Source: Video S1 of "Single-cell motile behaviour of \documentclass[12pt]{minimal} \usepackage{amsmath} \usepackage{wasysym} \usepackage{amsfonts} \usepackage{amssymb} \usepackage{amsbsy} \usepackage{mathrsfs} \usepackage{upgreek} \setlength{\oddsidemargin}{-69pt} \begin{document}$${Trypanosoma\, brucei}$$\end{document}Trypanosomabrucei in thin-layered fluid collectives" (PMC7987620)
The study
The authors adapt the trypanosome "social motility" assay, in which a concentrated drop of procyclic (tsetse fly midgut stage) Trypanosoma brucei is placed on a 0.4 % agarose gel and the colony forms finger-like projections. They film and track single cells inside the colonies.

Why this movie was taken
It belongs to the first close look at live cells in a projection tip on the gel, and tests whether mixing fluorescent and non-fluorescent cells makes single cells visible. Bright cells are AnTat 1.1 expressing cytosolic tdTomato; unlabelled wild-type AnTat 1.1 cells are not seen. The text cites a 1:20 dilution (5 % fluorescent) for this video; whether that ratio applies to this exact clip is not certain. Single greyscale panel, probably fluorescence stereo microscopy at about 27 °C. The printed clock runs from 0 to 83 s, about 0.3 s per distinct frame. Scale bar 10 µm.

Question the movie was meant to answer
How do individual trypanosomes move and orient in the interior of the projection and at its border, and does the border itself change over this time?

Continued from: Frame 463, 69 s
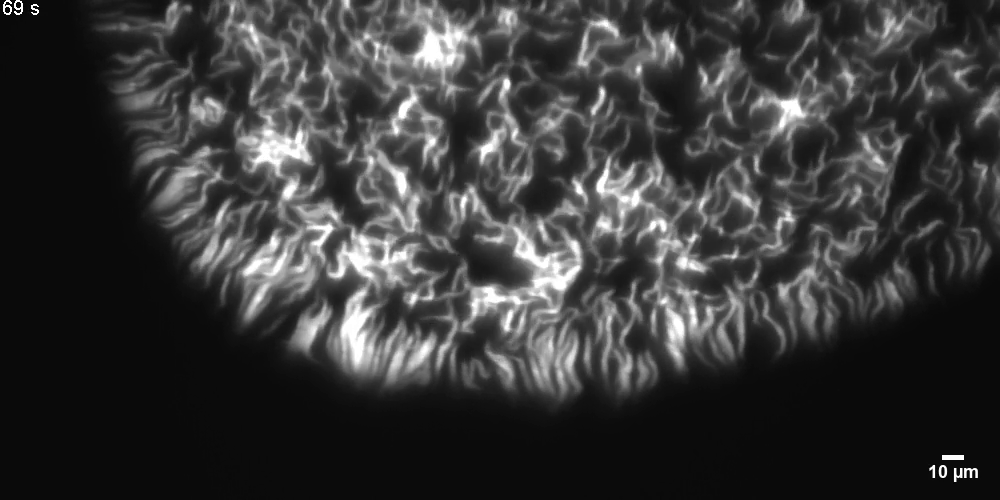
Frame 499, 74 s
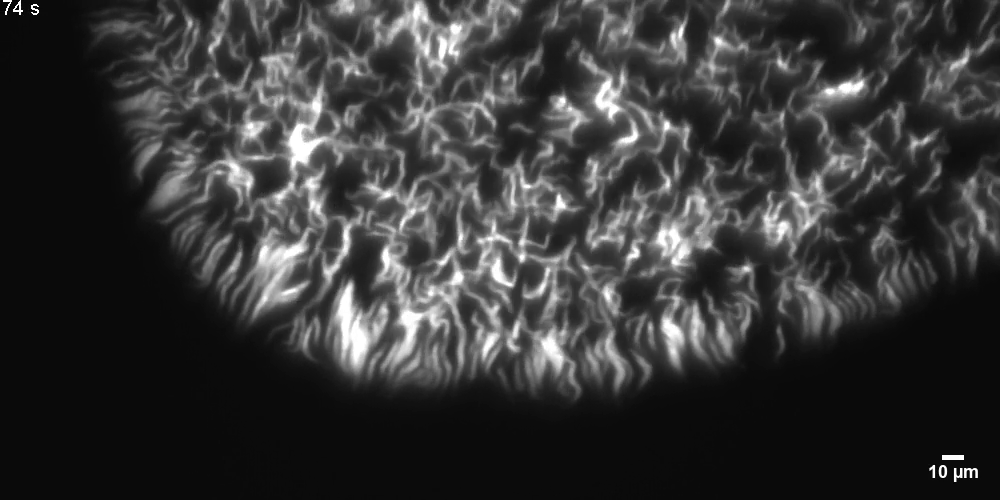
The trypanosomes refill the sharply bounded vacancy behind the front within about 3 s, while the fluid edge still shows no measurable advance. A compact clump sits on the vacancy's inner rim at 70 s and loosens by 72 s as labelled cells cross the space. By 74 s a mesh of curved cells reaches the palisade, so the jam and vacancy were both transient, probably because cells slip free once they reorient.

Clumps elsewhere behave differently. The one inside the left flank spreads by 72 s and compacts again by 74 s near the same place. The one toward the right moves on again, by about 27 µm along the colony, and straightens into an elongated bright body, perhaps a few coupled swimmers or a single bright cell.

Past the front, an existing border cleft widens by about 71 s and persists with a lone cell beside it, while nearby border cells stay parallel. Unlabelled cells may occupy it.

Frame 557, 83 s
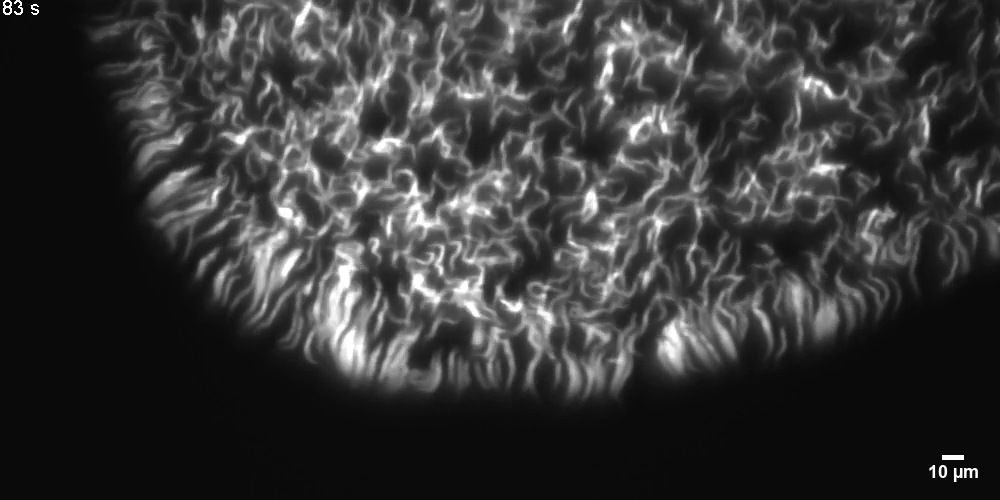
The trypanosomes end the movie still remixing inside an edge that no longer advances: the front of the labelled border lies about 8 µm beyond its position at 0 s, nearly all of it gained in the first 30 s. The clump inside the left flank disperses by 76 s. The elongated body toward the right stays bright near its place to about 81 s, then becomes a wavy strand by 83 s, which fits a few coupled cells, or one, better than a large jam.

A band poor in labelled cells reappears behind the front by 81 s. Curled, tangled cells largely refill its left part by 83 s, so this separation recurs but remains transient, although unlabelled cells may occupy it.

The palisade also exchanges vacancies. A cleft opens right of the front by 77 s and persists, while the one further right fills with parallel cells by 83 s. Neighbours probably shift sideways as they beat, though none can be traced here. Beside the long-lived front bundle, a pocket opens by 83 s, with cells bent along the edge, probably deflected by it. Confinement thus orders border cells without fixing them.

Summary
Procyclic trypanosomes swim by flagellar beating in a fluid film whose edge confines them. From 0 s they occupy two arrangements: a border palisade, roughly perpendicular to the edge, and an interior of bending, crossing cells. The interior pattern is half changed after about 1 s and almost unrelated after 5 s, whereas border patterns last several times longer. Clumps and pockets usually last seconds, such as the jam and vacancy behind the front at 66 to 74 s, so mutual obstruction is probably temporary.

The palisade persists but reorganises. Bundles form and loosen, a left-flank cleft closes at 12 to 13 s, and single cells join the border at 41 to 43 s and 53 to 55 s. Perpendicular order is strong to about 30 µm from the edge and almost gone beyond 50 µm, so crowding and contact with the edge probably maintain it.

Along the front, the labelled edge creeps outward by about 7 µm in the first 30 s (roughly 0.25 µm per second), then holds within 1 to 2 µm to 83 s. The left flank gains 5 to 8 µm, mostly between 16 and 33 s, and the right flank almost nothing.

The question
The movie answers this largely. Interior cells reorient and remix (0 to 5 s; compare 23, 43 and 59 s), whereas border cells stay mostly perpendicular to the edge while flexing, shifting sideways and bundling. A few bend along the edge (48 and 83 s). Cells do enter the border: at 41 to 43 s one slides into a gap from behind the palisade, and at 53 to 55 s one moves roughly 10 to 15 µm outward and turns to stand among the border cells. In a companion movie with sparse labelled cells, a tracked cell repeatedly travels between the interior and the colony edge. Dense labelling here hides most longer paths, so typical speeds, individual beats, which end leads and how often cells leave the border remain unresolved.

The border keeps its rounded form and advances by less than a cell length. The unequal advance around the edge argues against stage drift alone. However, the fluid edge itself is not visible, so a bulging edge cannot be separated from labelled cells moving up to an edge that was already there.

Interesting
1. A band poor in labelled cells forms behind the front palisade at 21 to 23 s and again by 81 s. Cells may be retained at the border faster than the interior replaces them. I am moderately sure it recurs, but unlabelled cells may fill it. Labelling both populations in different fluorophores and tracking exchange would test this.

2. Border clefts and bundles outlast most interior clumps. The cleft beside the bundle between the left flank and the front remains while that bundle loosens at 63 to 65 s. Local edge shape may favour cleft positions, a tentative idea. Imaging the fluid edge alongside the cells, or confining them behind shaped edges, would test it.

3. Neighbouring border cells often share nested, similar curves, clearly at 43 and 83 s. Their beats may be coupled through contact or fluid, but packing alone could match their shapes, so confidence is low. Faster imaging at lower labelled fractions, comparing beat phase between neighbours and in flagellar-motility mutants, would test this.

